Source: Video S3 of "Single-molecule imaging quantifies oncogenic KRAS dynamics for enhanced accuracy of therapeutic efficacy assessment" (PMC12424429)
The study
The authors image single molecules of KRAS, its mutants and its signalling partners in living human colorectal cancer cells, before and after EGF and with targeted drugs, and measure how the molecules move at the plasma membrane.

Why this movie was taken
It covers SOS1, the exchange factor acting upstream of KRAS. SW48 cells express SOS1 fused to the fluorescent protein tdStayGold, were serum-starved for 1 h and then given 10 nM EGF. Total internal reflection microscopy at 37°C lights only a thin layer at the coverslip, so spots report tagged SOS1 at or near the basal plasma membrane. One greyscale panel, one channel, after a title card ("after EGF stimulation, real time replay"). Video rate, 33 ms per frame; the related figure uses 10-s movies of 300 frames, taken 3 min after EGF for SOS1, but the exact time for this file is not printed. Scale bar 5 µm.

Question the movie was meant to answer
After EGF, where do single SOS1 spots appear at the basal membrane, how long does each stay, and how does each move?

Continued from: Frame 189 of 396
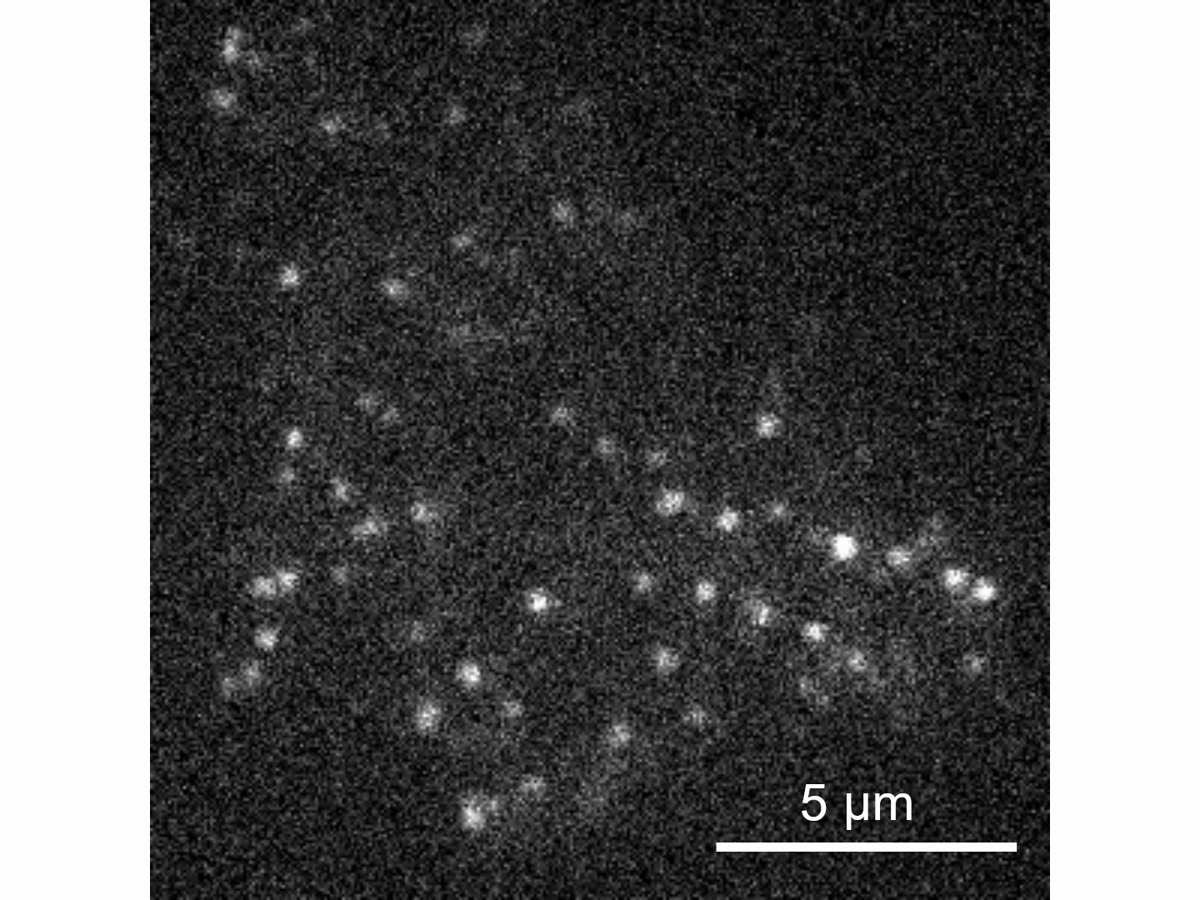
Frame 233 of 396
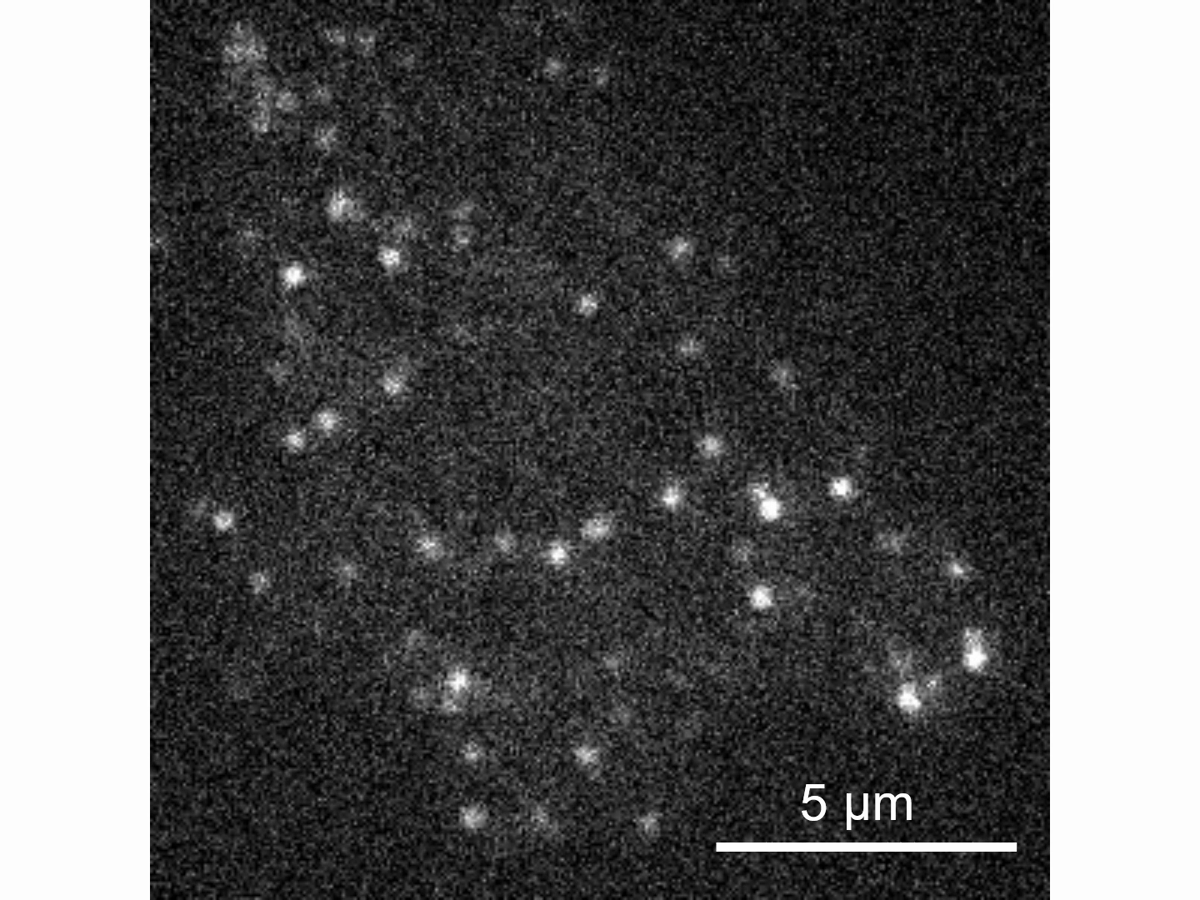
SOS1 keeps a few fixed sites occupied while the rest of its binding turns over. Across this 1.5 s, two left-flank spots, one of them the survivor of the stationary doublet, and a spot in the lower tip hold position within about 0.1 µm. The doublet site falls to about half its brightness or less for some 0.7 s, then jumps above its former level; the tip spot halves and recovers. Bleaching alone would not reverse, so second copies may have come and gone, SOS1 may have rebound, or a fluorophore may have blinked. Either way, these sites probably outlast a typical SOS1 stay, as a slow receptor complex would.

Fixed sites are not confined to the rim. In the upper interior of the cell, a bright SOS1 spot appears in a single step and stays within about 0.05 µm for the last 0.4 s, near a dimmer one present for nearly the whole interval. In the lower body, another spot shifts only about 0.3 µm over 1.2 s, then disappears.

The right lobe fills, nearly empties about 1 s in, and refills, but several of its spots hold for roughly 0.6 to 0.9 s, so its turnover is not uniformly fast. Dozens of spots remain overall, so arrivals still balance losses. If the fixed spots are single long-lived copies, bleaching is slow and most brief stays probably end by unbinding.

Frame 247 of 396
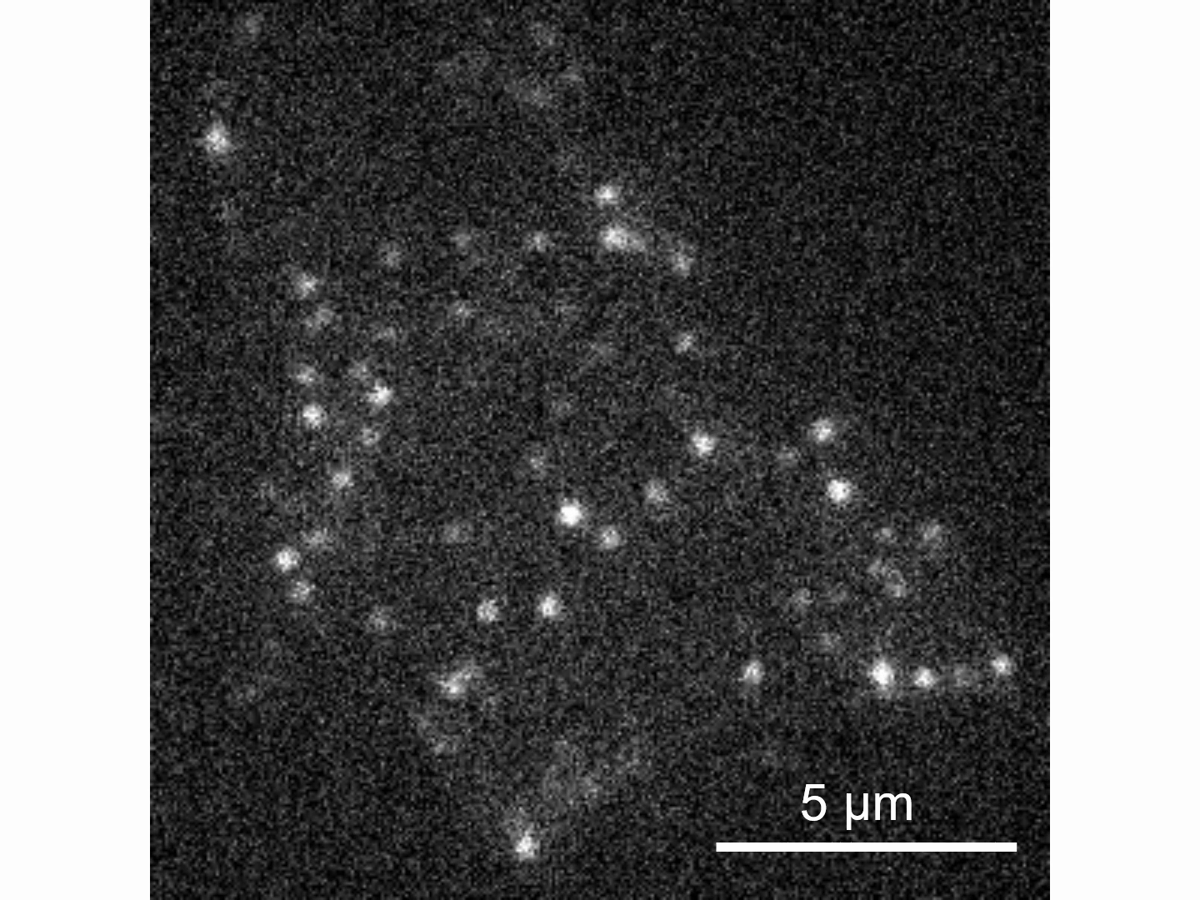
SOS1 is now holding at a group of sites between the cell's centre and right lobe while its surroundings turn over. Across this 0.46 s, two bright spots there stay within about 0.15 µm, and a third, dimmer one shifts only about 0.25 µm. That fits SOS1 anchored separately on slow receptor complexes, though rapid rebinding is still possible.

In the upper interior, the recently settled SOS1 spot keeps its place throughout but drops to about half its brightness in a single step near the end, consistent with loss of one fluorophore, or of one of two copies, rather than departure of the complex. A nearby flank spot, probably the long-lived doublet survivor, holds for about 0.3 s; a fainter spot then lies roughly 0.25 µm away, so its partner may have moved or another SOS1 replaced it.

At the lobe's lower edge, a second spot appears about 0.4 µm from a bright one, which fades while the newcomer remains. Followed less closely, this handover would look like one moving molecule.

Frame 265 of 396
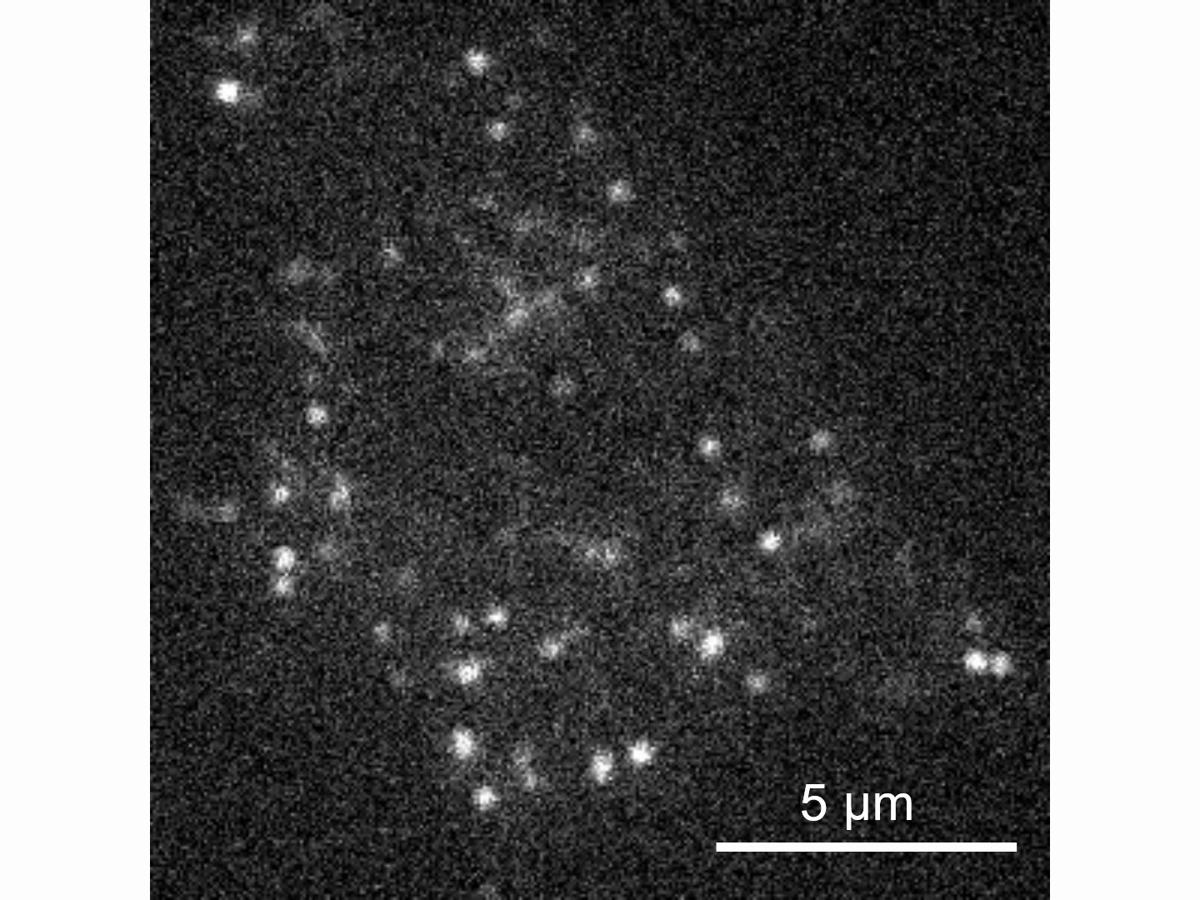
SOS1 is settling in at some sites while the membrane around them empties. At the outer end of the right lobe, one spot holds its place for the whole 0.6 s. A second joins within about 0.2 s, roughly 0.4 µm away, and both then stay within about 0.1 µm while nearly all other bright spots in the lobe disappear. The membrane there has evidently stayed near the glass, so those losses are more likely unbinding or bleaching.

The lower tip gains a similar pair. SOS1 occupies one site for about the last half second, and another spot joins 0.6 to 0.7 µm away and holds for 0.2 s. These spacings exceed a typical clathrin pit, so separate receptor complexes fit better than two copies in one pit.

On the lower left flank, a bright SOS1 spot stays within 0.1 µm throughout. Higher up, faint smears near the end probably reflect more mobile or briefly bound SOS1, so slow and fast binding coexist.

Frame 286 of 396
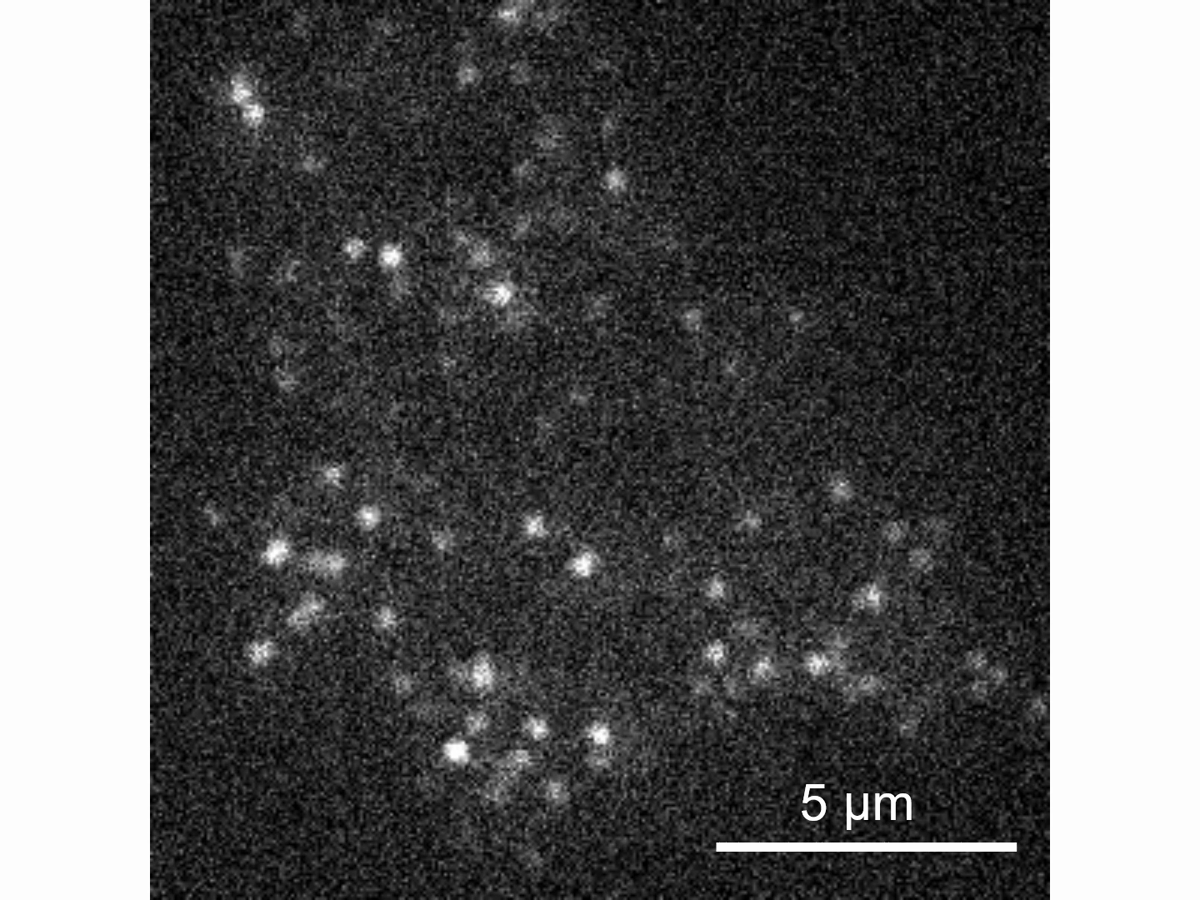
SOS1 appears to be coming back to a site it had left. On the lower left flank, the bright spot goes out almost at once, flashes once, and is otherwise missing for about a quarter second; then a spot of the same brightness shines within roughly 0.1 µm of the same place and stays to the end. A site near the upper left empties and refills similarly. A new SOS1 binding to a persistent dock, perhaps a slow receptor complex, would explain both; blinking or chance arrival in a crowded area remains possible.

Other SOS1 shows no such gap: one spot on the upper right margin stays within about 0.2 µm for the full 0.7 s, and the one in the upper interior is lit throughout. Some long stays may therefore be serial rebinding, while others look like one continuous hold.

The right lobe's outer pair does not leave together. One member drops abruptly to about 40% of its brightness after some 0.37 s, the other about 0.2 s later, and both stay on as faint spots at the same places. Loss of one fluorophore or one copy fits better than departure of either complex. SOS1 meanwhile repopulates the rest of the lobe within the last quarter second.

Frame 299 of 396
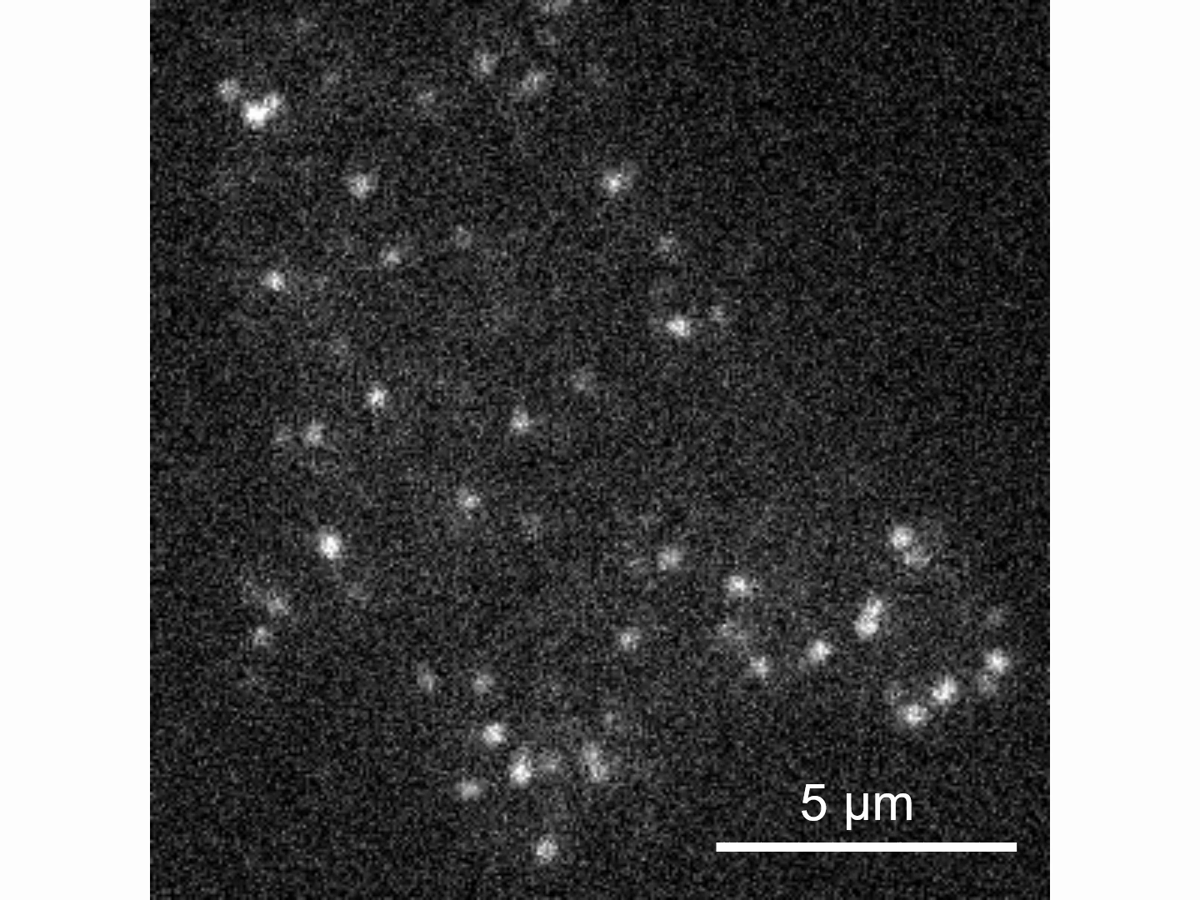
SOS1 is holding at widely separated points on the basal membrane while most of its other contacts turn over within the same 0.43 s. Four spots, two on the upper left, one on the upper right margin and one in the lower part of the right lobe, stay within about 0.2 µm in every view. The margin spot has now lasted nearly 2 s, and one of the upper-left pair, lying in the upper interior, about 2.5 s without a dark frame. That suggests a slow partner such as a receptor-GRB2 complex; any rebinding would have to be faster than one frame.

Near the cell's centre, one SOS1 spot holds for about 0.36 s, then almost vanishes. A second appears about 0.9 µm away within about 0.13 s and outlasts it, shifting about a quarter of a micrometre at the end. Such separate endings favour independent binding, with bleaching still possible.

The lower tip thins by roughly 0.25 s and then partly refills, while the outer right lobe gains bright spots. One outer spot stays nearly fixed for the last 0.3 s, so SOS1 can still bind stably there despite the earlier losses.

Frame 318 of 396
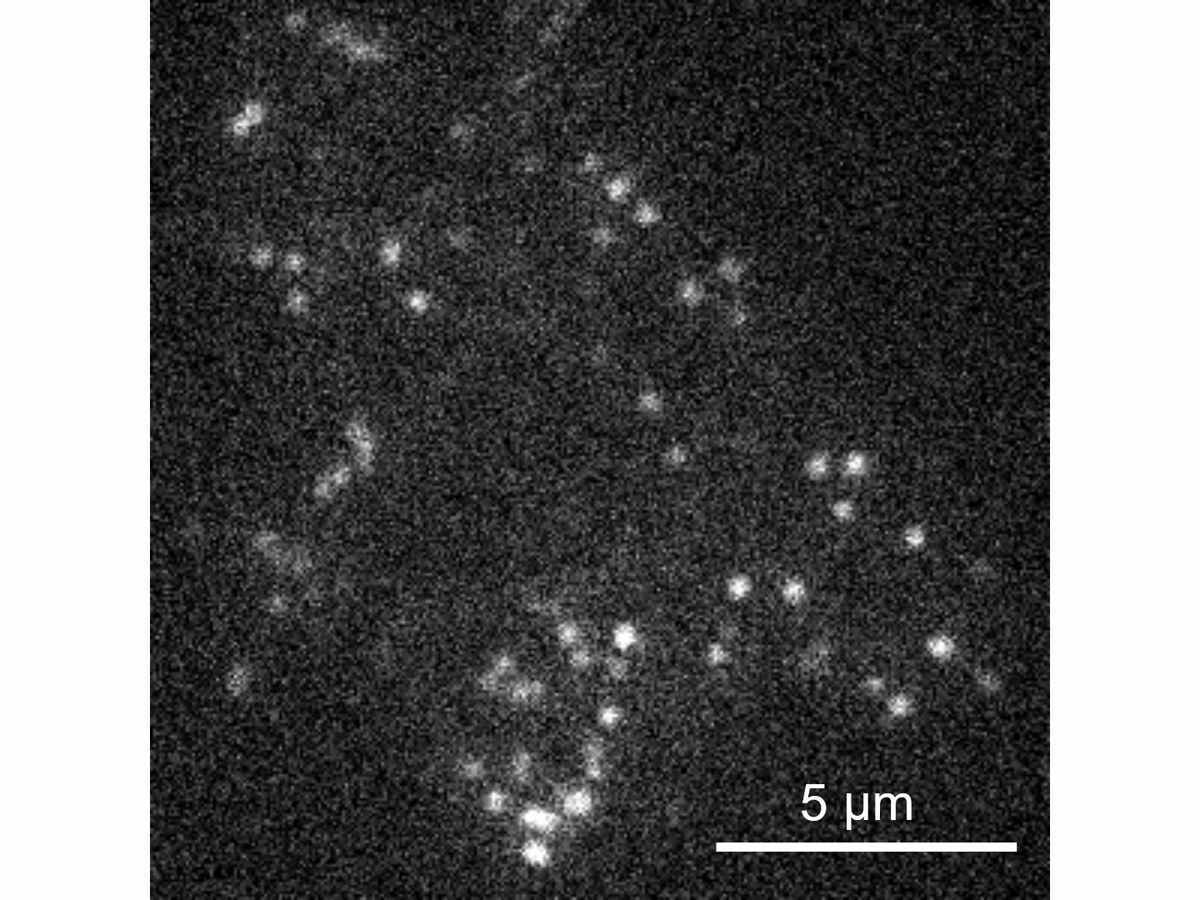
SOS1 is accumulating at the cell's lower tip around one firmly held spot. That spot, at the tip's extreme end, brightens within 0.1 s and then keeps its place within about 0.1 µm for the next half second, while others fill in above it over the last 0.2 to 0.3 s. Its brightness suggests more than one SOS1 copy at a slow receptor complex, although rebinding or the membrane pressing closer to the glass could contribute.

Between the centre and right lobe, SOS1 is briefly part of a streak about 1 µm long. A compact spot at the same site before and afterwards holds for the full 0.6 s, so neighbours probably landed beside an anchored molecule; one fast-moving SOS1 passing through is less likely.

A pair on the upper right margin keeps its roughly 0.6 µm spacing, dimming once and recovering, which fits blinking or rebinding at two docks. By contrast, a small group in the centre lasts only about 0.2 s, leaving that membrane nearly bare by the end.

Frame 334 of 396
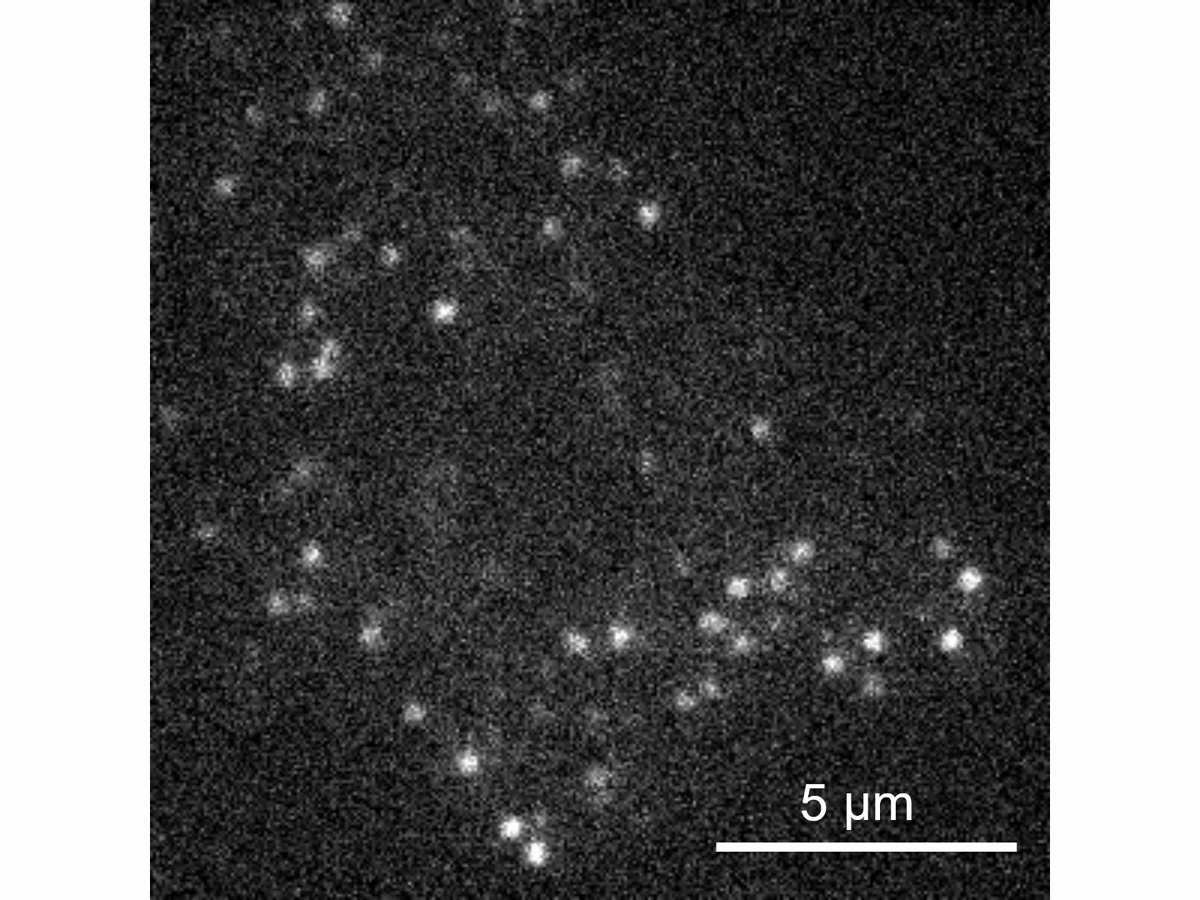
SOS1 is keeping a few anchored positions while most of the crowd at the lower tip disperses. Over about 0.53 s the tip thins from a dozen or more spots to a handful. Its outermost spot holds within about 0.1 µm, for roughly 1 s now, without obvious dimming. That argues against the tip lifting from the glass and favours separate unbinding or bleaching of its neighbours.

SOS1 also keeps its place on the upper right margin and between the centre and right lobe. The second of these dims once and recovers, as expected from blinking, rebinding or a copy coming and going. These sites span the cell, fitting scattered slow receptor complexes rather than one signalling zone.

Not every hold is rigid or indefinite: one SOS1 spot on the tip's left edge creeps about 0.3 µm in 0.4 s, perhaps with a mobile receptor, and a steady right-lobe spot disappears after at least 0.43 s.

